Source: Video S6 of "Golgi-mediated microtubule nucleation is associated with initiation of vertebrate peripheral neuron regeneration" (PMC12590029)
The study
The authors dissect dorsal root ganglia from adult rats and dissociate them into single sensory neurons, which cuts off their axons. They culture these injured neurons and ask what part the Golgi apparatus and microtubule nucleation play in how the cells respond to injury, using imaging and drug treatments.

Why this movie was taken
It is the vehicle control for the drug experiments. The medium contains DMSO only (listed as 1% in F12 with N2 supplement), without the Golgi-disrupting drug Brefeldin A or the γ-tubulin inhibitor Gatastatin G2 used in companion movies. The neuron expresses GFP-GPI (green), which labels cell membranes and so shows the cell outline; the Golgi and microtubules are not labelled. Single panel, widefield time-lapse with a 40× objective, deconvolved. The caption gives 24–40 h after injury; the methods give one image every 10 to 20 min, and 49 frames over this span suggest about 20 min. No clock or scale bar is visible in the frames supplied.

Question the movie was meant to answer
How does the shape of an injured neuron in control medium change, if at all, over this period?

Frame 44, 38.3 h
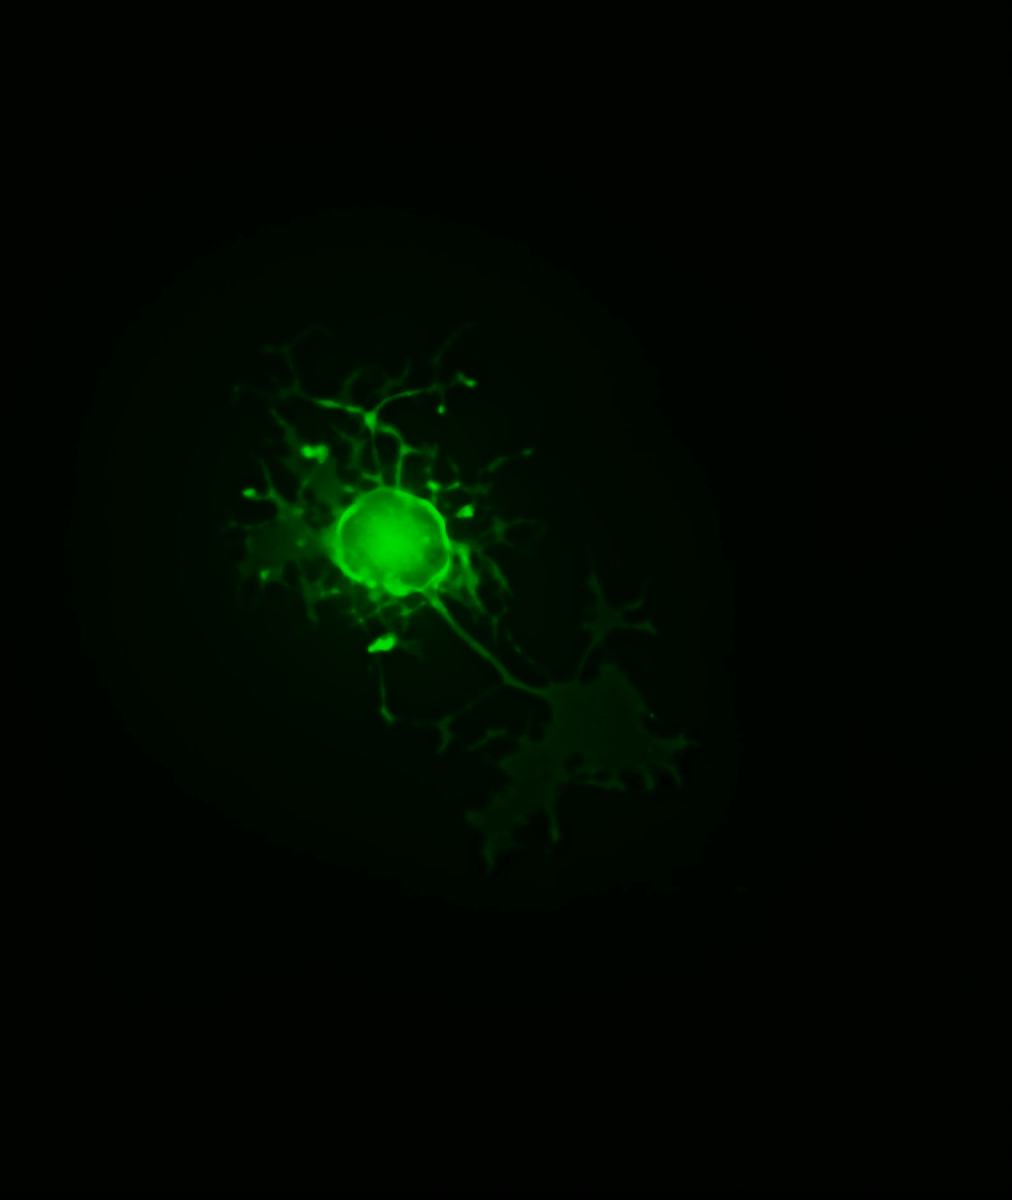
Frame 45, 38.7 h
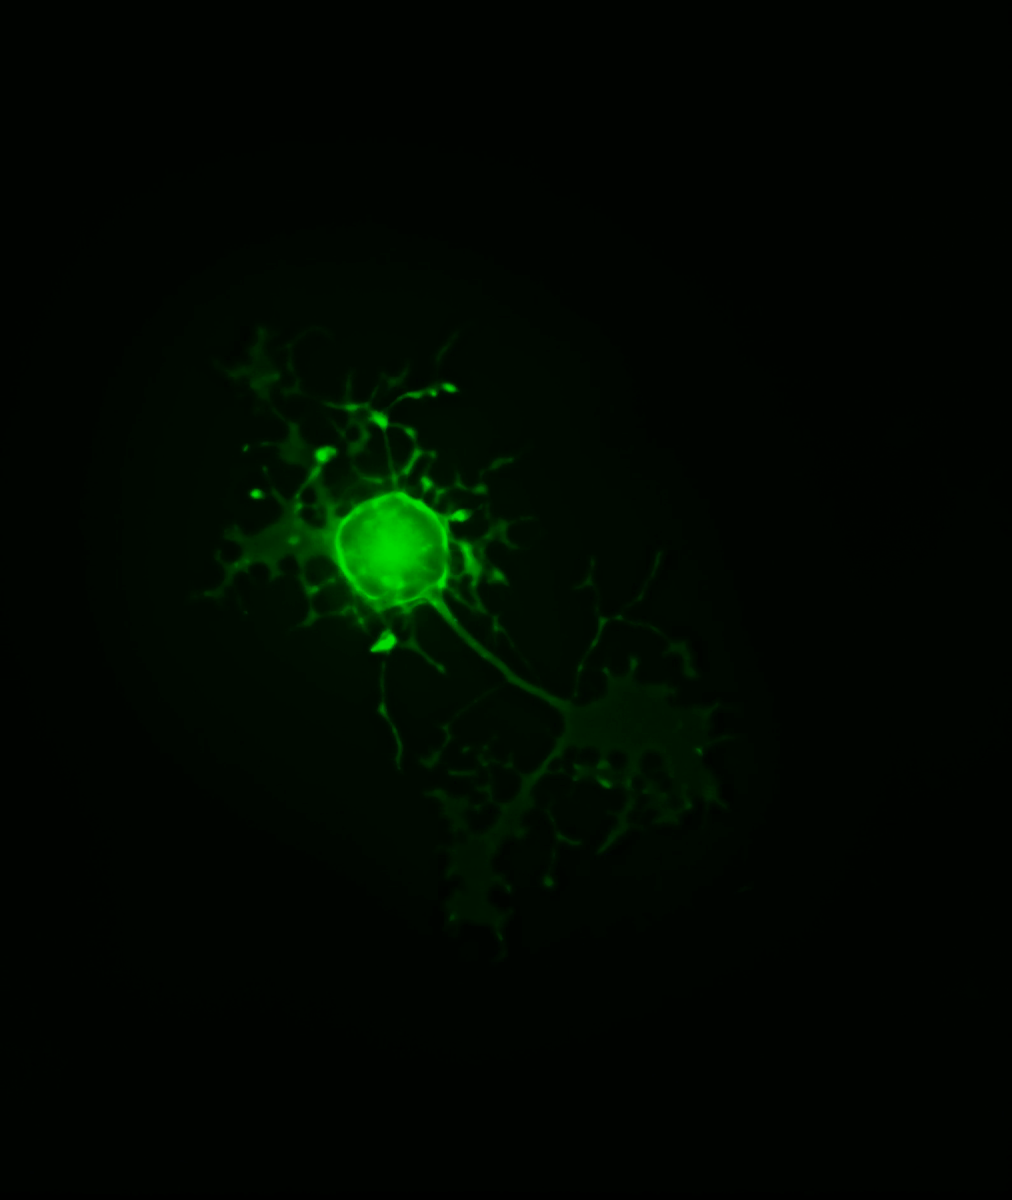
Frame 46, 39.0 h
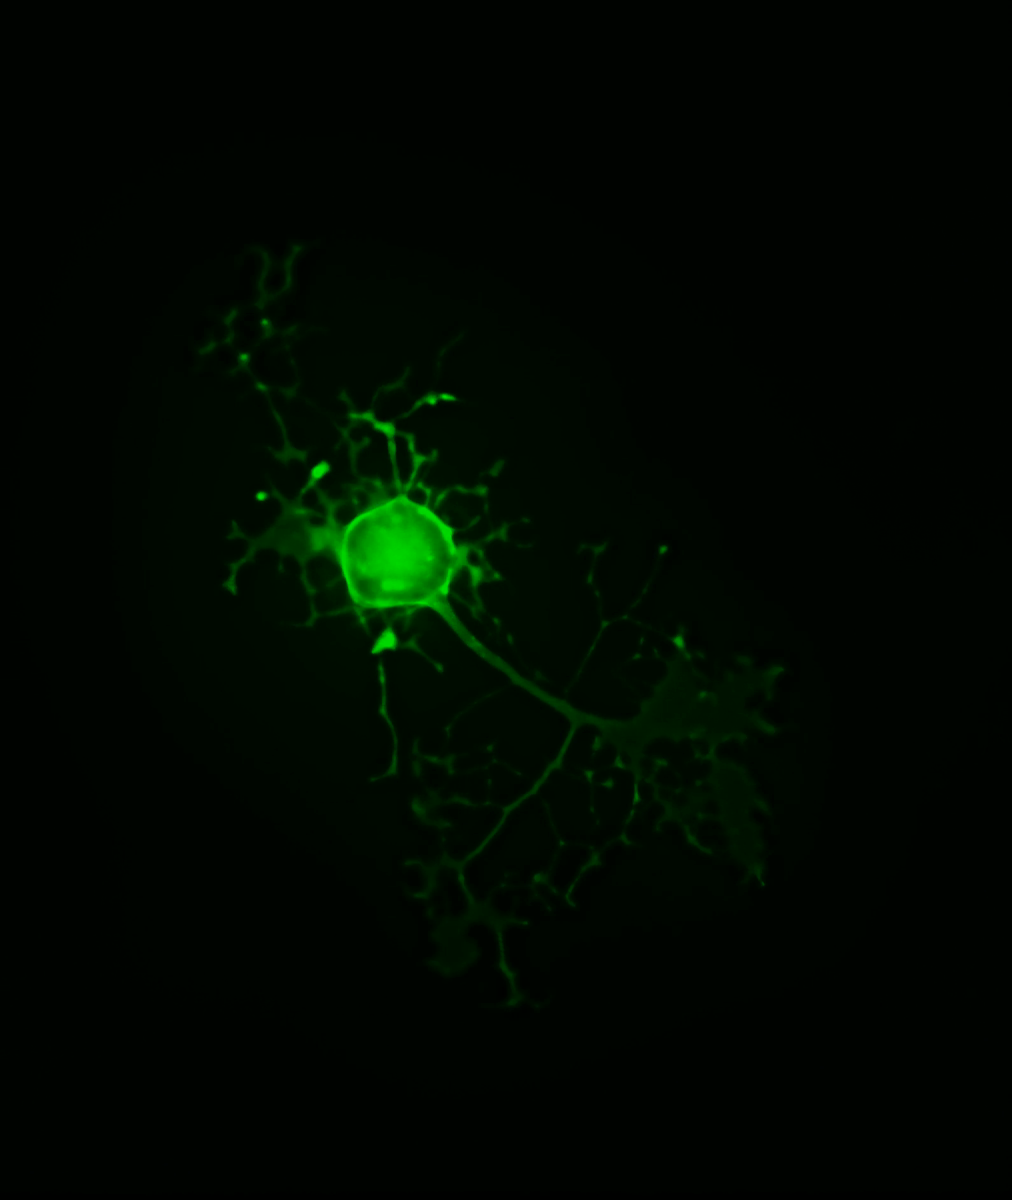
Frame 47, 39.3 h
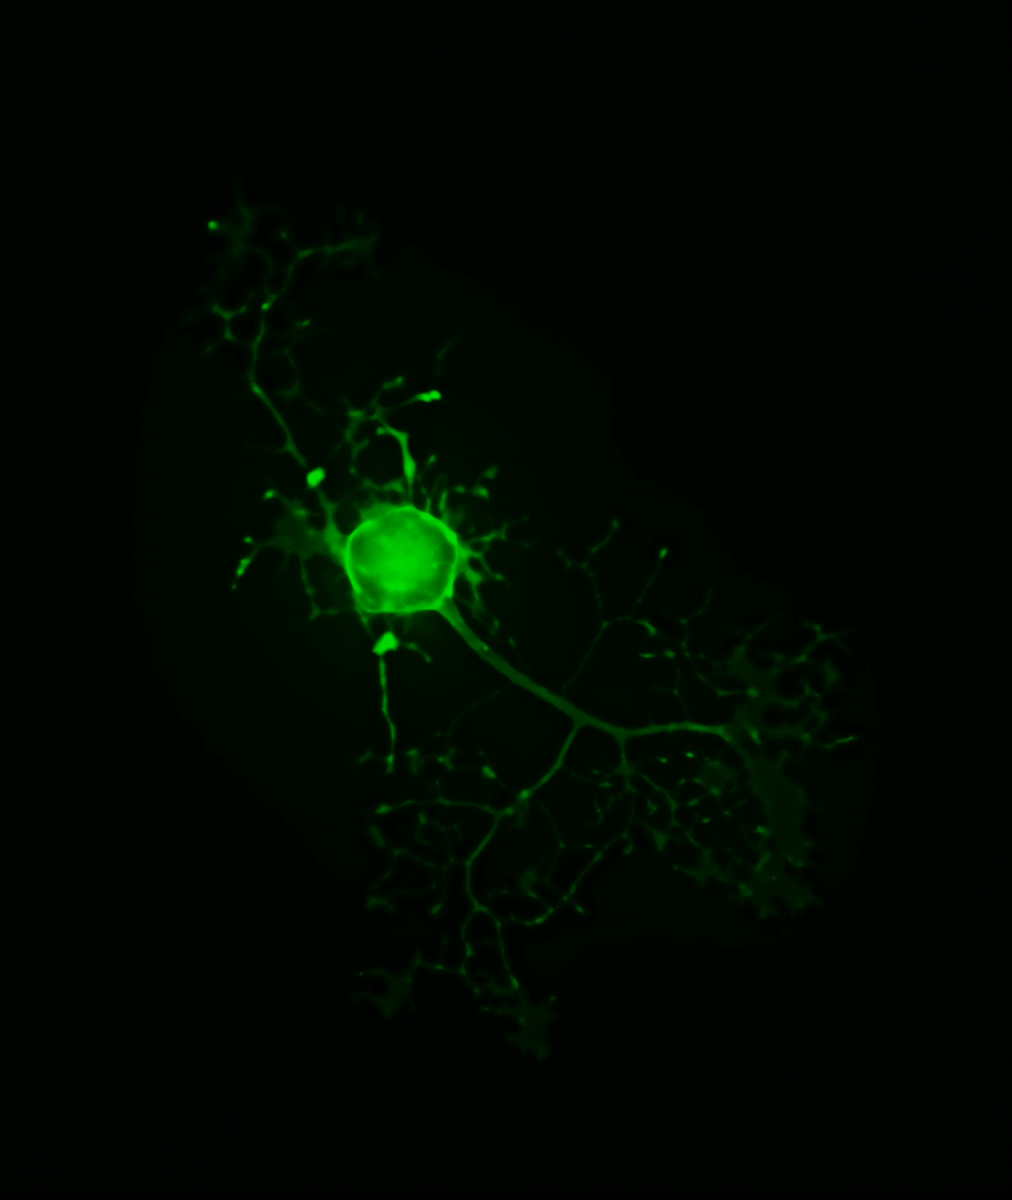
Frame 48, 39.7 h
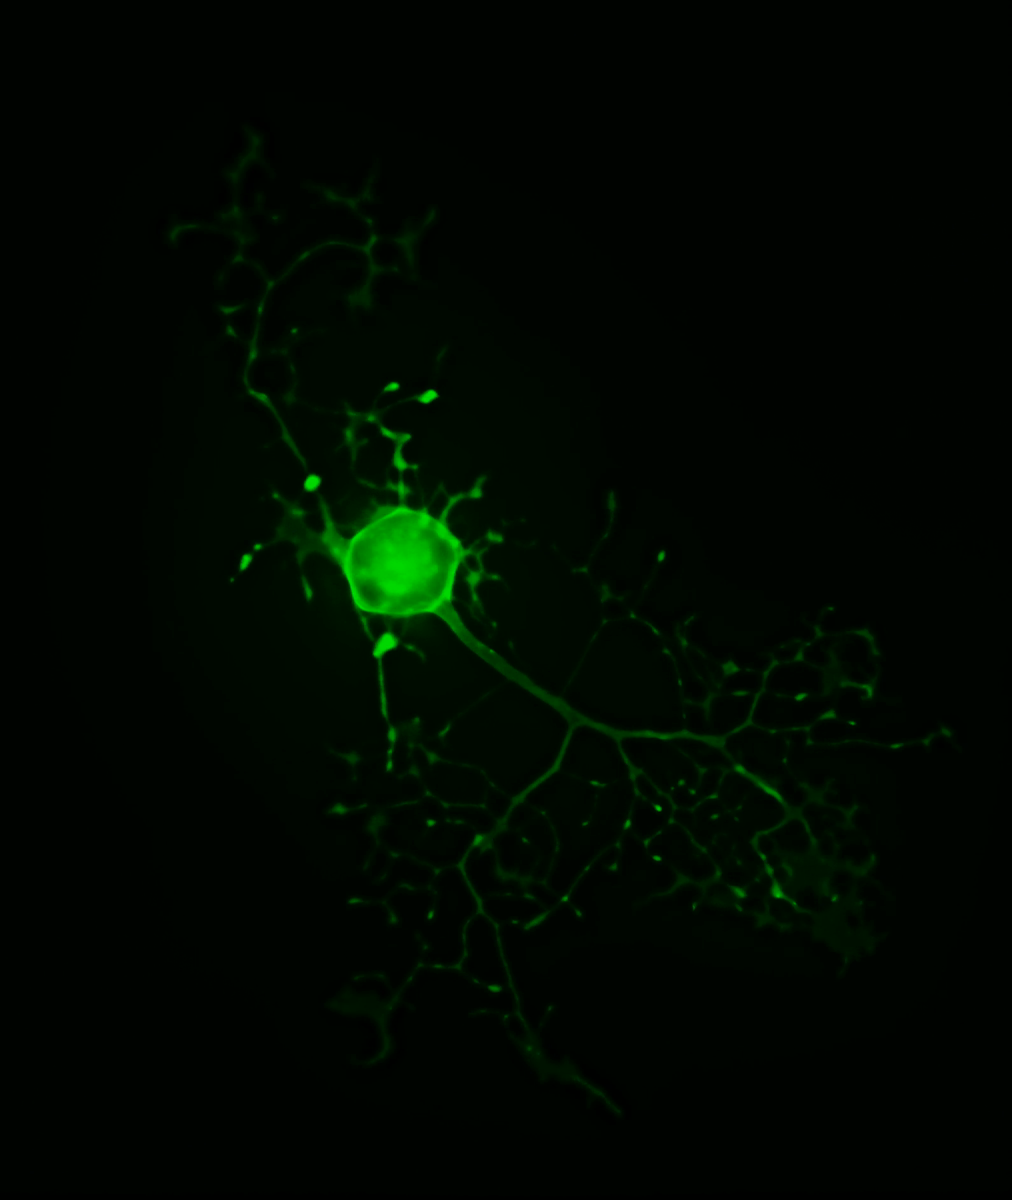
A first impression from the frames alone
A branched tree is carved out of one broad growth cone by holes opening in its sheet. Seen: at 38.3 h the leader ends in a continuous sheet wider than the cell body. By 38.7 h its middle has opened into strands and beads, and by 39-40 h the same area holds a forked, many-branched tree with new small sheets at the tips. Established: growth cone splitting and interstitial branching are known routes to branches. Inference: many branches here appear to be remnants left by sheet withdrawal, so adhesion sites inside the sheet may set branch positions. That would give an injured sensory neuron a tree in about 1.5 h without serial budding.

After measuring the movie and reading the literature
Membrane sheet splits and opens into nerve branches
In one injured rat sensory neuron, a broad advancing membrane sheet split and filled with holes over about an hour and a half, leaving strips that persisted as part of a branched tree, but former sheet ground was no richer in branches than the rest of the tree's territory.

In one control neuron, a leading process ends at 38.3 h in a broad, almost unbroken, two-lobed sheet. Twenty minutes later a deep bay separates the lobes and rows of round openings line the lower edge. By 39-40 h the region holds forked trunks, a fine mesh and small tip sheets. The openings are real gaps in the label: close to outside background and far below the sheet, with steady brightness.

The strong reading, that the tree is carved from this sheet, did not pass the test available. Of 246 final junctions, 136 (55%) lie on ground once covered by sheet, but that ground is 54% of the tree's territory, so there is no enrichment; the thin skeleton gives 53%, or 29-64% depending on segmentation. The sheet is not consumed in place either. It keeps advancing, and labelled area grows from 24.7k to 80.2k pixels. The first step is mostly splitting from the edge, with enclosed holes dominating only later.

What survives is narrower. The two lobes become the two main limbs. Strands bridge the openings when these first appear, and later strands mostly follow earlier ones: 75-82% match the previous skeleton, against 38-46% for shifts within the same ground. Skeleton density there does not rise afterwards. This favours remnants over slow later sprouting, although about 30% of strand pixels vanish and 15-21% of bare ground is relabelled each frame. Withdrawal and regrowth within 20 minutes cannot be excluded. Adhesion, actin and microtubules are unlabelled, so any adhesion-site rule is untested.

No other movie of five shows the full sequence. One control turns broad sheets into thin branches, mainly by narrowing. Another branches through lateral growth cones and a third keeps its sheet. Sheets also give way to strands under BFA and Gatastatin without a growing tree, and in this same neuron one small sheet ended as beads. Opening a sheet is thus not enough for a lasting tree.

The paper prints the 39 h still in Fig. 4E without describing the process. The nearest known paper opened already lists growth cone splitting and lamellipodia as branch precursors in hippocampal neurons, where such branches often collapse. What is left as new is one example of a perforated terminal sheet leaving a mesh. I score it as a new case of a known kind, needing imaging at a minute or less with cytoskeletal and adhesion markers.

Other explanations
1. Fast withdrawal and new filopodia inside each 20 min gap. For: sampling cannot exclude it; 15-21% of bare ground is relabelled each frame. Against: strands already bridge the first openings; later strands rarely appear on bare ground; skeleton density in ground opened at frame 46 falls from 54.7 to 36.2 per 1000 px. About 20%.
2. Tip advance and serial budding make most of the tree, with the sheet overlap only proportional to area. For: no enrichment of junctions (55% v 54% of area) and 54% of the skeleton first occupied by thin process or new ground; mmc2 branches laterally. Against: the two main limbs come from the two lobes, and core strands persist above null. About 40% as the larger share; certainly contributes.
3. Focus, deconvolution or threshold artefact. Against: near-background holes, sharp neighbouring strands, stable brightness, several settings. Mild edge darkening is present, and the share does vary with settings. Under 5%.
4. Partial collapse or DMSO/light stress. For: beading, and one lower sheet ended as beads. Against: labelled area more than triples and new tip sheets form. About 10%.

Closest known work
Nearest, opened: PMC8714070 (passages). Mouse hippocampal neurons, 10 min frames for 24 h; branches classed by precursor as growth cone splitting, filopodium, lamellipodium or mixed; splitting and lamellipodial branches often collapse within hours. Same: branches from splitting and sheet-like precursors. Left as new: in one adult injured sensory neuron, rows of openings in a large terminal sheet leaving a mesh; not described in the passages read.
PMC3549987 (passages opened): zebrafish motor axon first branches by growth cone bifurcation, then collaterals. Same order; differs in vivo and has no sheet opening in those passages.
PMC4529215 (passages opened): Wnt3a enlarges DRG growth cones and increases lamellar protrusion during axon remodelling. Same cell type and lamellar growth cones; differs in cue, and no holes or conversion to a tree in those passages.
Recalled, neither found nor opened: interstitial branches from lamellar remnants of paused growth cones. A lead only.

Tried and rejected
"All or most of the tree is carved from one sheet": not supported. Enrichment of final junctions or skeleton on former sheet: tested, absent. Extensive refilling of opened ground by sprouting: skeleton density does not rise, though some relabelling of bare ground occurs. Artefacts of bleaching, saturation, duplicates and motion: not found. The earlier 'on existing structure' count (84-97%) was inflated, because 58-66% of the ground lies within 4 px of label; it is replaced by densities and an in-region shifted null. No conversion to micrometres was made. Other search hits were judged by title and opening only.

